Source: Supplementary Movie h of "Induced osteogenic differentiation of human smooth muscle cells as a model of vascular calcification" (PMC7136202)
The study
The authors isolate smooth muscle cells from human arteries, healthy and diseased, grow them in different culture media (VascuLife, DMEM, M199), and compare their markers, contractility, proliferation and response to osteogenic stimulation, to build an in vitro model of vascular calcification.

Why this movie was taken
It belongs to the contractility test. Cells in culture were stimulated with 10 µM carbachol and imaged for about 15 min at 37 °C and 5% CO2. Movies g to j show donors ID3 to ID6 after one passage in VascuLife medium; by order this should be ID4 (from a carotid stenosis, first expanded in DMEM plus FGF, EGF, insulin and ascorbic acid), but the file does not name the donor. Single greyscale transmitted-light view, no fluorescent marker, 5× or 10× objective. The authors say they outlined the membrane of single cells to show area change; outlines may not be visible here. Printed clock runs from 0 to about 14 min; many frames are repeats, with about 34 distinct images. Scale bar 500 µm.

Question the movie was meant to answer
Does the area or shape of individual cells change during carbachol exposure in this medium, and if so, how much?

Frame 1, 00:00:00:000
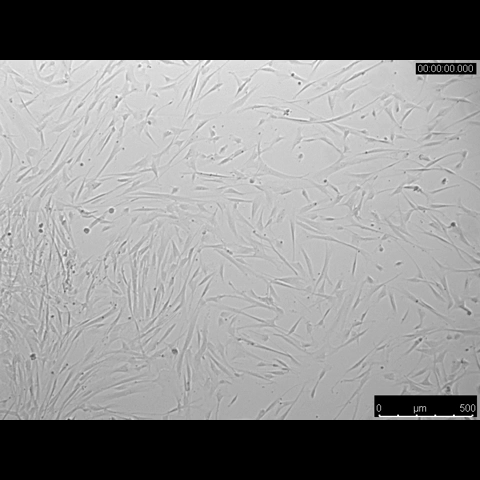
These are smooth muscle cells from a human artery, which in the vessel wall set its diameter by shortening. Carbachol, a stable acetylcholine mimic, tests whether they still can. In contractile smooth muscle, Gq-coupled muscarinic receptors (mainly M3) release stored calcium through IP3. Calcium-calmodulin then activates myosin light-chain kinase, and myosin pulls on actin anchored at focal adhesions, while RhoA/ROCK signalling sustains the tension. A cell that responds should draw in its ends and lose spread area within minutes, unless its adhesions hold and the force stays isometric. Culture often pushes these cells toward a proliferative, synthetic state with less contractile protein and fewer muscarinic receptors, so a weak response is also plausible.

At clock zero the cells are spread and adherent: most are slender spindles, many roughly 100–250 µm long, with tapered ends, and a few have several processes. On the crowded side they pack into aligned, swirling bundles, probably by contact guidance between neighbours. In the sparser area of the close-up, single cells have free edges and long thin extensions, so retraction would be easiest to detect there. The scattered dark, round bodies are probably loosely attached or dying cells, or debris; being present already, they cannot be counted as a carbachol response. Shape alone reveals neither contractile phenotype nor resting tone.

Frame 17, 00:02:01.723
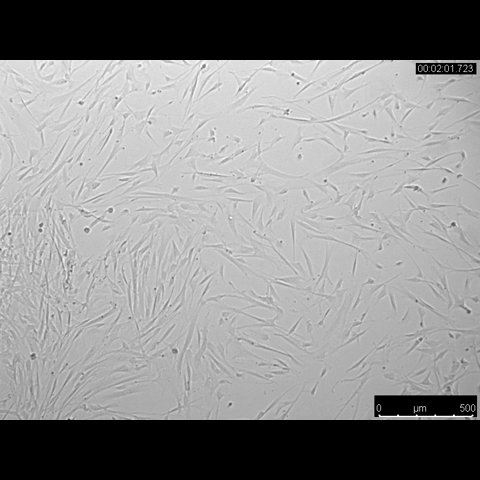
Two minutes into the recording, most of the smooth muscle cells show no visible shortening. In the sparser area, the long spindles keep the same tips, curvature and gaps to their neighbours, and the branched cells keep their processes. The crowded bundles have not pulled apart either, so there is no collective contraction at this resolution. Calcium-driven myosin activation usually develops within seconds to minutes, so either these cells generate little force or their adhesions hold it isometrically.

Two small cells are exceptions. One isolated spindle beyond the lower edge of the bundles shortens to a dense-ended body at one minute and is compact and rounded at two. Another, among the aligned cells on the crowded side, is a dark, elongated body at one minute and a rounded one at two. In both, the elongated outline itself disappears, which fits retraction or loss of adhesion better than a loose body settling on top, although cell death could look similar.

Several small dark bodies have shifted or appeared while the spindles beneath stayed put, supporting the view that some are loose material.

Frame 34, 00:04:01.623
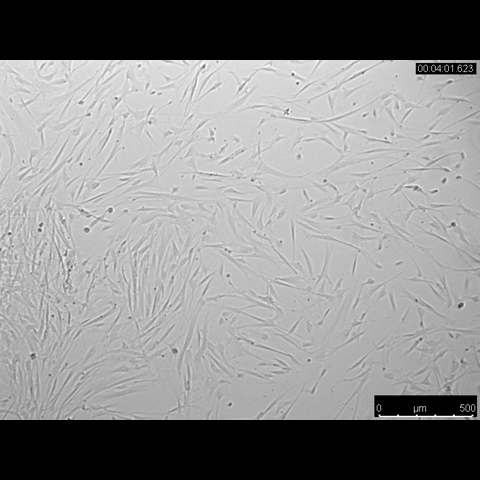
A few smooth muscle cells now collapse abruptly, while nearly all their neighbours hold their shape. In the sparser area, two cells still keep their extended forms at three minutes and are compact by four. One, a spindle beside the dense cluster, loses its long process and shrinks from roughly 150 µm to a short, dark body near its former thicker end. The other, a dense-ended cell with side processes, pulls them in and rounds up. A minute earlier, a small elongated cell on the crowded side rounded up next to the one that had just done so, and a cell end in the branched group drew into a dense knob.

Since the extended outlines vanish, loose debris settling on top does not explain these changes well, although a few floating bodies do settle elsewhere. Actomyosin tension probably pulled the ends free once adhesions failed, a near all-or-none collapse rather than graded shortening. Carbachol could have raised that tension, but weak attachment or cell death could look similar, and no untreated control is shown. Elsewhere the cells barely move, mostly by less than 2 µm since the start, so any response is sparse rather than shared by the population.

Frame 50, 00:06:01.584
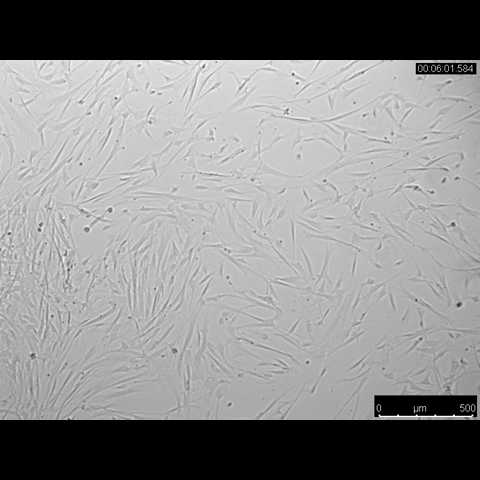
The smooth muscle cells show no spreading wave of retraction after the sparse collapses, but a few change gradually. In the open area, most long spindles and branched cells keep their tips, processes and gaps to neighbours through five and six minutes, and the crowded bundles remain in register. A small dark spindle in the upper sparse region, already condensing since the start, finishes as a compact body by five minutes. In the aligned cells above the central bundles, one spindle slowly draws in one end, by roughly 30 µm since time zero. That pace is closer to graded contraction, or to the tail retraction of a migrating cell, than to sudden detachment.

The compact cell beside the dense cluster stays short and condenses further. That fits ends that have lost their adhesions, but it does not separate contraction from injury or death.

In responsive smooth muscle, the initial calcium rise and myosin phosphorylation would usually have developed by now, with slower RhoA/ROCK signalling sustaining force. Because graded shortening is confined to isolated cells, a strong, population-wide change in cell area looks less likely. It does not exclude isometric tension. A few small round bodies shift slightly while nearby spindles hold still, as expected of loosely attached material.

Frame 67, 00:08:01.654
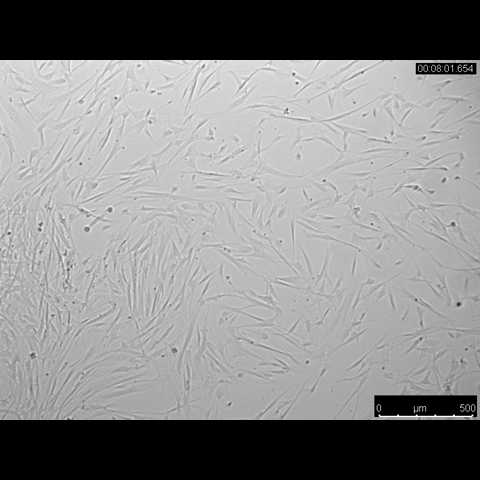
Another smooth muscle cell pulls in its ends while the surrounding population stays spread. In the small branched group in the open area, an elongated cell roughly 100 µm long at six minutes is a short, irregular body by seven. It is slightly more compact at eight, with bright and dark edges suggesting that it has thickened as it lost spread area. Most of the shortening fits within one minute, so this again looks like adhesions giving way under actomyosin tension rather than slow, graded contraction.

Its neighbours keep their tips and processes, and the crowded bundles stay in register. Carbachol reaches all the cells at about the same time, so isolated collapses minutes apart do not look like a synchronous response. They could reflect cell-to-cell differences in muscarinic receptors, contractile protein or adhesion strength. Apoptosis, or early rounding for division, could also compact a cell, and later frames may help separate these.

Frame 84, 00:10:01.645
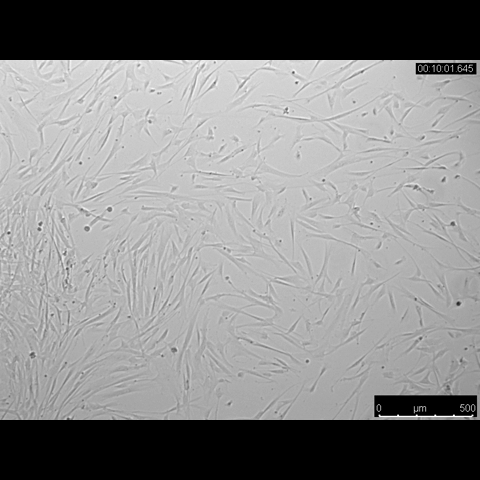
Three more smooth muscle cells pull in between eight and nine minutes, far apart, while the population around them stays spread. A flat, pale cell on the crowded side gathers into a narrow, dense spindle. A spindle within the aligned bundles draws one end back by about 50 µm and thickens. In the upper region, an elongated cell shortens and bunches up at its broad end. Each change fits within one minute and then holds, as expected if one edge loses its grip and actomyosin tension gathers the cell toward what still adheres. Three within a minute could be a late cluster of responses, a small disturbance of the culture, or chance.

Some earlier collapses are reversing. The two cells that rounded on the crowded side have become paler and wider, so they are flattening and respreading. That argues against death in these two. The dense-ended cell that rounded in the sparse area is now a smooth sphere, which detachment, death or mitosis could all produce.

Most long spindles and the branched cells keep their tips and gaps to neighbours, so a delayed, population-wide shortening is still not seen. Firm adhesions holding isometric tension, or weak muscarinic coupling and little contractile protein in cultured cells, remain possible; traction force or myosin light-chain phosphorylation could separate these.

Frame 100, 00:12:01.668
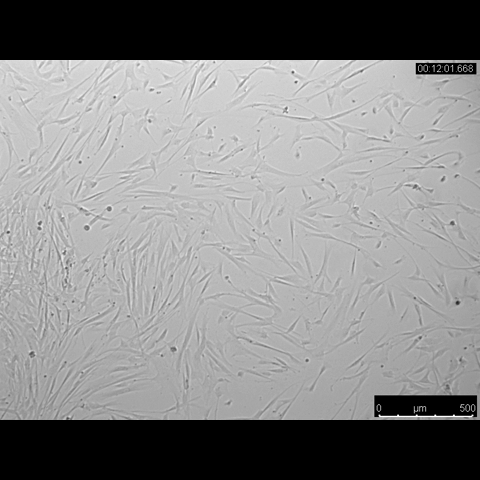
A few more smooth muscle cells retract between ten and twelve minutes, against a population that stays spread. Beside the branched group, a pale, flattened cell gathers into a sharper, narrower spindle by eleven minutes. Near the centre, fine processes crossing between neighbours draw together into a small dense knot by twelve, opening a clear gap beside it. In the upper sparse region, another spindle shortens gradually and thickens. These are again single-cell events, some sudden and some graded, so contractile tension is present in at least some cells, whether or not carbachol raised it.

Other cells go the opposite way. The two cells that rounded early on the crowded side keep flattening, and a compact cell beside the aligned spindles, dense at the start, is now a pale, star-shaped one. Some of the rounding in this culture is therefore reversible, and I see no breakup typical of apoptosis, though fine blebs could be missed at this magnification.

Most long spindles and the aligned bundles keep their tips and contacts. Muscarinic receptors can desensitize during sustained agonist exposure, but nothing here measures receptor signalling. Isometric force also remains possible in cells whose adhesions hold.

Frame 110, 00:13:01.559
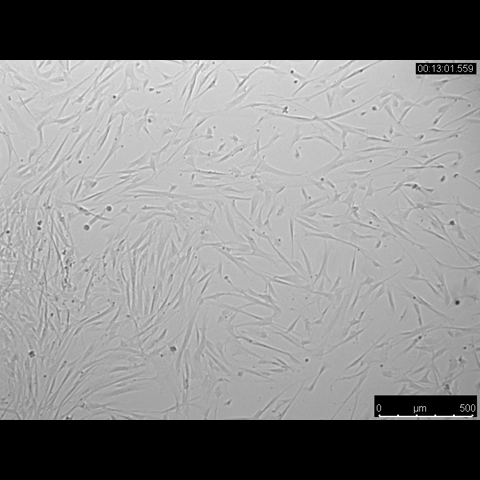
One small smooth muscle cell rounds up in this minute while the rest of the population adds no clear contraction. Among the branched cells in the upper sparse region, a small body that had been elongated for twelve minutes becomes a dark sphere roughly 20 µm across. Because its elongated outline is gone, rounding explains it better than loose material settling; loss of adhesion under tension, death or entry into mitosis remain possible. The spindles and branched cells elsewhere in the open area keep their tips and gaps to neighbours, and the bundles stay aligned.

With the recording nearly over, the population shows no obvious shared loss of spread area during carbachol. About a dozen or more cells among hundreds pulled in, at scattered times, most of them abruptly and a few gradually. This probably reflects weak muscarinic coupling or little contractile protein in most cells, or adhesions strong enough to keep force isometric; the unchanged outlines cannot rank these. Linking the retractions to carbachol would need an untreated control.

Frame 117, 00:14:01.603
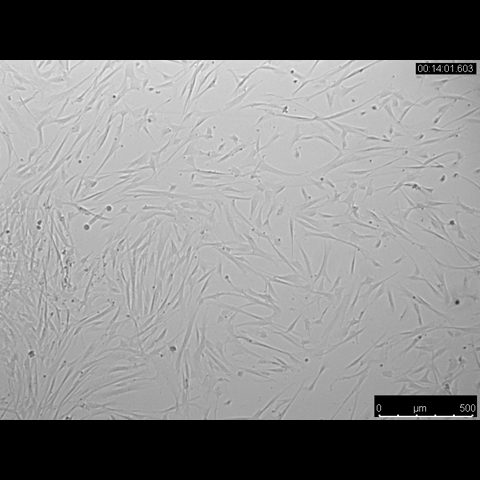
The smooth muscle cells end the recording mostly spread and still, with no new retraction that I can resolve in this last minute. Spindles, branched cells and the aligned bundles keep their tips and contacts, and the small cell that rounded a minute ago in the upper region stays round.

For the movie's question, most cells show no obvious change in shape over 14 minutes of carbachol. A spindle of about 150 µm that shortened by a tenth would bring its tips about 15 µm closer together. Where cells can be followed from first to last image, nine in ten spots have shifted by less than about 4 µm relative to the whole field, and the sheet as a whole has not shrunk. Narrowing is harder to exclude, because many cells are only a few pixels wide, so moderate area changes could go unseen. The retractions were large in single cells but sparse, and some cells that had rounded flattened again, closer to local loss of adhesion than a shared contraction. Weak receptor coupling is plausible: in other work, many cultured human coronary smooth muscle cells gave no calcium response to carbachol [PMC8446542]. Little contractile protein or isometric force remain open too; a calcium or traction-force measurement would help separate them.

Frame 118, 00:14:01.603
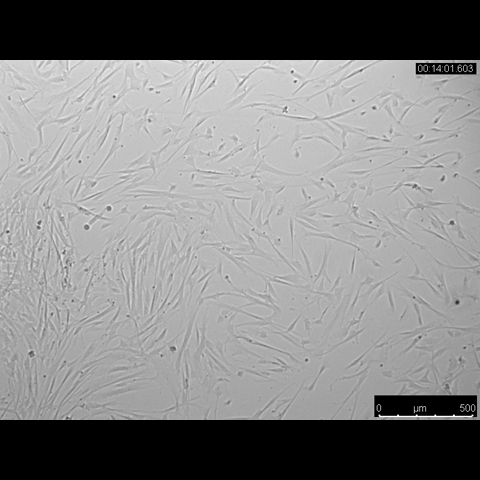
The smooth muscle cells give no new evidence here, because the clock has not advanced and this is the same image shown again. The identical spindles, branched cells and bundles therefore cannot count as extra time without contraction, and the last real observation remains the one at about 14 minutes.

The reading of the whole recording stands: most cells kept their spread shape in carbachol, while a scattered minority pulled in at different times and some rounded cells flattened again. Whether the quiet majority lacked muscarinic signalling or contractile protein, or pulled isometrically against firm adhesions, cannot be settled from outlines. Because the movie has no untreated control and no clear pre-stimulus baseline, it also cannot show whether carbachol caused the retractions.

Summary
Arterial smooth muscle cells shorten when receptor-driven calcium release activates myosin light-chain kinase and myosin pulls on adhesion-anchored actin; RhoA/ROCK signalling can sustain the force. Carbachol should trigger this through muscarinic receptors, but only if the cultured cells retain receptors and contractile machinery. The movie shows shape, not signalling or force.

At 0 min the cells were spread: aligned bundles on the crowded side, spindles and branched cells elsewhere. Most kept their ends and their gaps to neighbours through 14 min. A scattered minority pulled in, usually within one minute: two small cells by 2 min, another and a cell end in the branched group by 3, two larger cells between 3 and 4, one between 6 and 7, three far apart between 8 and 9, two more between 10 and 12, and a small one that rounded between 12 and 13. A few others shortened gradually over many minutes. Several rounded cells later flattened again. The abrupt changes probably reflect adhesions giving way under tension, but injury, death or, for rounded cells, mitosis could look similar. The crowded bundles never pulled apart.

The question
Partly. Individual cells can change shape strongly: the clearest spindle went from roughly 150 µm to a short, compact body between 3 and 4 min, a cell of roughly 100 µm shortened between 6 and 7 min, and a bundle spindle drew one end in by about 50 µm between 8 and 9 min. Most cells did not: among 121 spindles measured, the median length at 14 min equalled that at 0 min, and in areas that could be followed nine in ten spots shifted by less than about 4 µm. I cannot give a reliable percentage area change, because no outlines are visible and many cells are only a few pixels wide; modest narrowing could be missed. The movie therefore argues against large, shared shortening in this medium, but does not exclude small changes or isometric force. Elsewhere, carbachol for 30 min reduced the area of isolated vascular smooth muscle cells on soft gels [PMC8830533], so a stiffer culture surface or a shorter exposure might matter. Without a pre-stimulus baseline or untreated control, the retractions cannot be attributed to carbachol.

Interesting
Retraction is mostly abrupt in single cells while neighbours hold, and some of it reverses: two cells that rounded by 2 and 3 min were paler and wider by 10 to 14 min, and a compact cell beside the aligned spindles opened into a star shape. Others stayed compact. I am fairly confident of the pattern, not the cause. Paired vehicle and carbachol recordings with a calcium reporter and a death dye, with and without atropine or a ROCK inhibitor, would help.

Retractions occurred in both settings: among isolated cells, on the crowded side and in at least one spindle inside an aligned bundle. Crowding therefore does not fully protect a cell, but events are harder to see there, so rates cannot be compared. Three fell within the same minute hundreds of micrometres apart, which could be chance or a disturbance of the culture. Seeding at graded densities with sparse membrane labelling, plus traction-force imaging, could test this.

Small dark granules lie along part of the crowded region from 0 to 14 min, staying nearly in place. They could be adherent debris, dead-cell remnants or, speculatively, early mineral in cells from diseased tissue. Their persistence is clear; their identity is unknown. Alizarin red or a fluorescent calcium-mineral probe, combined with a viability stain, would distinguish these.

